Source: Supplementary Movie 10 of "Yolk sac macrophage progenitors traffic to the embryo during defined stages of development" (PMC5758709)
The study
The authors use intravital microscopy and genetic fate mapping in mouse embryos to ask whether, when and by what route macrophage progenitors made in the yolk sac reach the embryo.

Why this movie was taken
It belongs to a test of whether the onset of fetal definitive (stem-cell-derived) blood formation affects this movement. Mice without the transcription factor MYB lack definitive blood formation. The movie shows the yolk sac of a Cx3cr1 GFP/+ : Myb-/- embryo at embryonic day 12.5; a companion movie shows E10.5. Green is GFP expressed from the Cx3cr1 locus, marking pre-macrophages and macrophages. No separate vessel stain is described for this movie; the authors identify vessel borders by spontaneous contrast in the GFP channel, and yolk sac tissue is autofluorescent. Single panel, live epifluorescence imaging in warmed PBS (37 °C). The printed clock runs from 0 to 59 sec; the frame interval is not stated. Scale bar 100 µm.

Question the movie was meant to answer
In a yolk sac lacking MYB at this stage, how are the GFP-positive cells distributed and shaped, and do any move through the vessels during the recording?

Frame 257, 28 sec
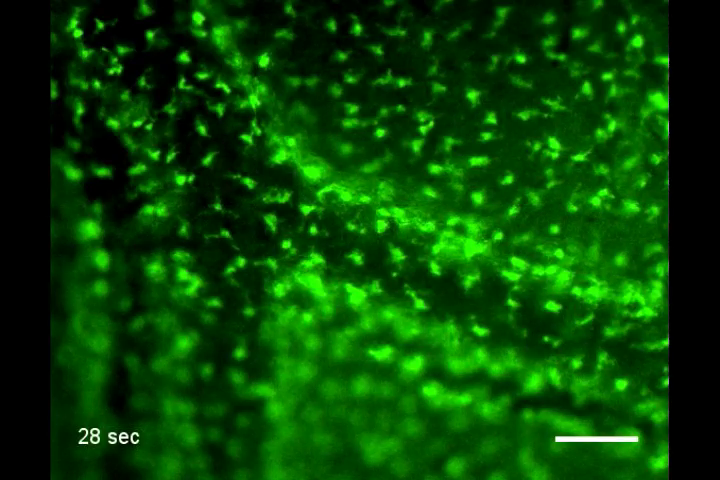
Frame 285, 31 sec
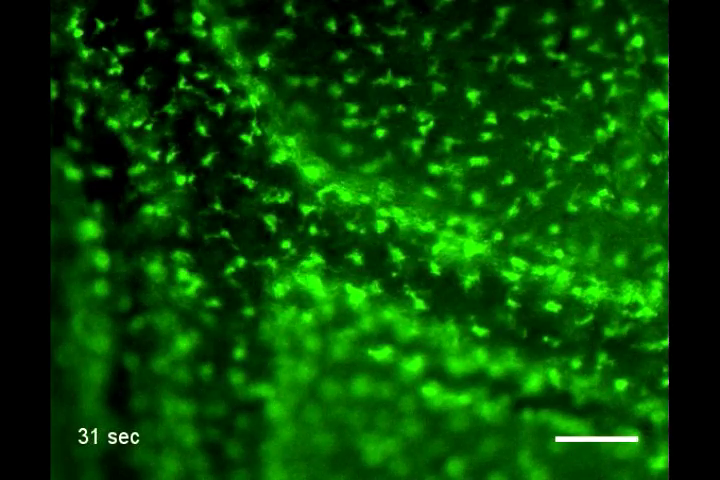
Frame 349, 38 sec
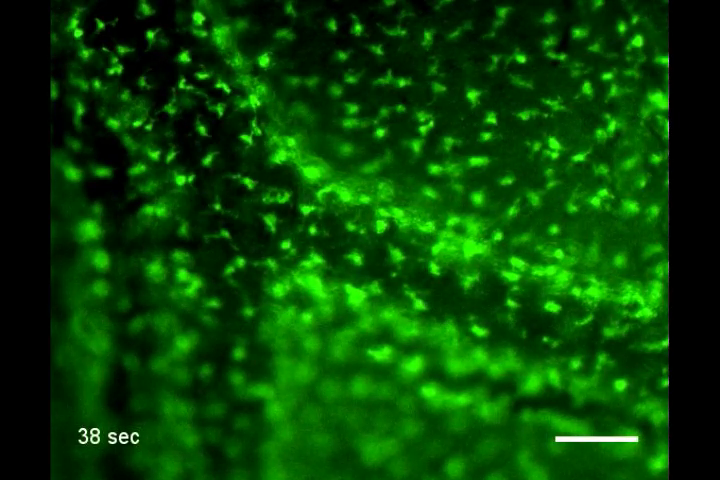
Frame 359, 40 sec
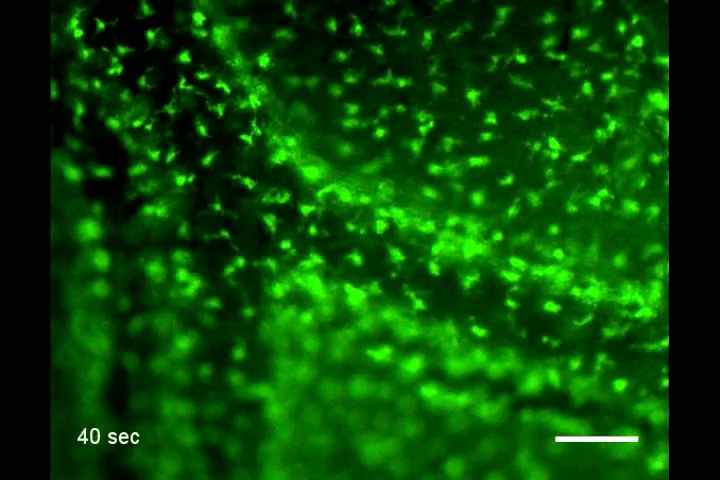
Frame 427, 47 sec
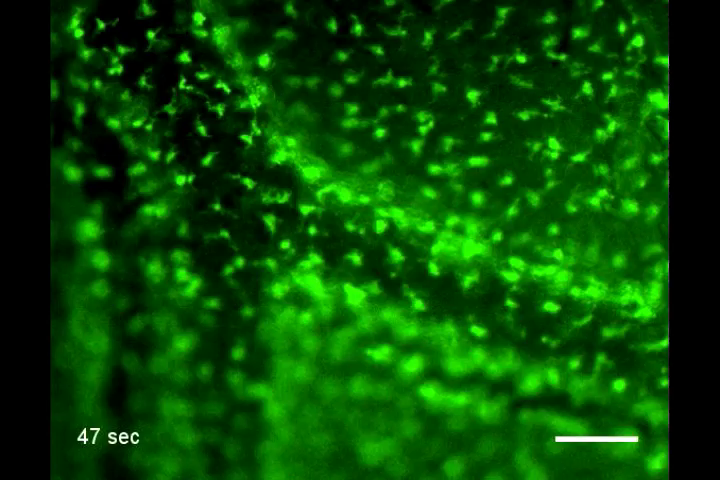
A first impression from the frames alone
The only clear traveller moves from trunk into branch, so it may be arriving or recirculating instead of leaving the yolk sac. The frame-by-frame notes follow one round GFP-positive cell from the wide trunk past the fork into a narrower branch. Flow that divides from a trunk into branches is typical of the arterial side of a vascular tree, whereas veins usually collect branches into a trunk. In the yolk sac, vitelline arterial blood comes from the embryo. If this vessel is arterial, the cell has already circulated through the embryo and is being delivered back. It would then show that yolk sac-lineage cells still circulate at E12.5 without MYB, but not that they still exit. The vessel's identity is inferred, and local loops in a plexus can run against this rule.

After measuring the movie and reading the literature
Travelling macrophage precursor follows blood into branching vessels
The one labelled cell seen travelling in this yolk sac moves with blood that splits from a wide vessel into two narrower ones, as in an artery, so it may be arriving from the embryo, but the vessel's identity was not tested.

The arterial identity of the vessel, on which the reading rests, could not be tested: no marker and no trace to the vitelline stem is available. What can be tested is which way the blood goes at the fork.

The cell is real: 1 of 1 clear traveller. It enters at the upper left at file frame 286, follows the trunk through the fork and leaves down the descending branch by frame 332, covering about 604 µm in 4.8 s. Drift is below half a pixel. The file repeats frames, so true sampling is about one picture per 0.4 s. No comparable bright traveller appears in the rest of the minute, in line with the near-one-per-minute value plotted for Myb-/- at E12.5.

One cell cannot tell a dividing fork from a converging one, so the other branch is the key. With the cell's frames removed, blood texture moves towards the fork in the trunk and away from it in 2 of 2 daughters: +22 px per source frame in the descending branch and +58 px in the right branch. The sign holds in every segment and both halves of the movie, and still tissue is within 2 SE of zero. Against this, single frame pairs are noisy (52-58% forward in the right branch), and one of the few shuffled controls reached -0.045 beside a measured +0.068. The trunk is widest, 124 µm against 107 and 83 µm. I put a diverging fork at about 90%; a local venous loop remains possible.

The E10.5 Myb-/- movie gives one more testable branch. After drift correction a stream of GFP-positive cells runs along a main vessel, and 2 of 2 cells tracked in its side branch go outward; averaged texture there agrees at only 2.5-3 SE. In the E12.5 Cx3cr1-GFP movie the side vessels were inconclusive, so nothing is claimed for Myb-intact yolk sacs.

Dividing flow in large vessels is usually arterial, and vitelline arterial blood comes from the embryo (established knowledge). The likeliest reading, inferred, is that this cell was being delivered to the yolk sac; about 70%. Its origin is unknown.

The paper reads such cells as traffic from yolk sac to embryo. I found no artery-vein distinction in Fig. 4, the text searched, the supplement text or the review-file passages, nor in the literature searches. This does not refute export; it means a count in a dividing vessel is not a departure count. Separate counts in traced or stained arteries and veins would settle it.

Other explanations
1) Converging collecting vein: evidence against it at this fork, since the right branch flows away; about 5%.
2) Venous or plexus anastomosis that divides locally: not excluded; less likely for vessels of 83-124 µm with the trunk the widest; about 20-25%.
3) Two vessels crossing at different depths: the motion map is continuous and the cell passes smoothly from trunk to branch; depth was not measured; about 5%.
4) Drift, repeated frames or compression artefact: drift is under 0.5 px and tissue controls are within 2 SE of zero; under 2%.
5) The cell was released just upstream in the yolk sac and is on its first pass: not tested; it could have entered either kind of vessel locally; about 15-20%.
6) Flow altered by explanting: embryos up to E12.5 were mostly imaged separated from the mother; number and speed were reported similar when connected, at E10.5 only. Not tested here; a reversed vitelline flow seems unlikely while the heart beats (inference).

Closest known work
Nearest is PMC5758709 (opened; the source): same movies, counts and speeds, read as export; vessel type and flow topology not used. What is left as new is the direction of flow at the fork in Movie 10 and at one side branch in Movie 9.
PMC7858264 (opened at passages; practical guide to fetal intravital imaging, citing the source study): same yolk-sac imaging approach; the passages returned do not test inflow versus outflow of macrophage precursors.
PMC4138559 (opened at passages; yolk sac haemodynamics review): branched hierarchy, arterial/venous identity and flow imaging; no macrophage travellers in the passages read.
PMC6128864 (opened; correction): unrelated to Movies 9 and 10.
PMC5341067, PMC7879581, PMC6062755, PMC9124577: search openings only, not opened; the openings do not mention arterial versus venous traffic of these cells.
Recirculation of blood between embryo and yolk sac is textbook knowledge.

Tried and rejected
Drift and duplicated-frame explanations. Converging fork (right-branch flow speaks against it). Search for additional bright travellers: none comparable, dimmer ones not linked. Movie 4 side vessels as an E12.5 Myb-intact test: inconclusive; the right one was about 2 SE, the left one had no asymmetry. Averaged correlation in the Movie 9 side branch was only 2.5-3 SE, so cell tracks were used there. Pulsation as an artery test: not discriminating at 0.4 s sampling. A left-hand vessel in Movie 10 with slow downward texture was not assigned to the tree. Arterial markers and tracing to the vitelline stem: cannot be run on these files.

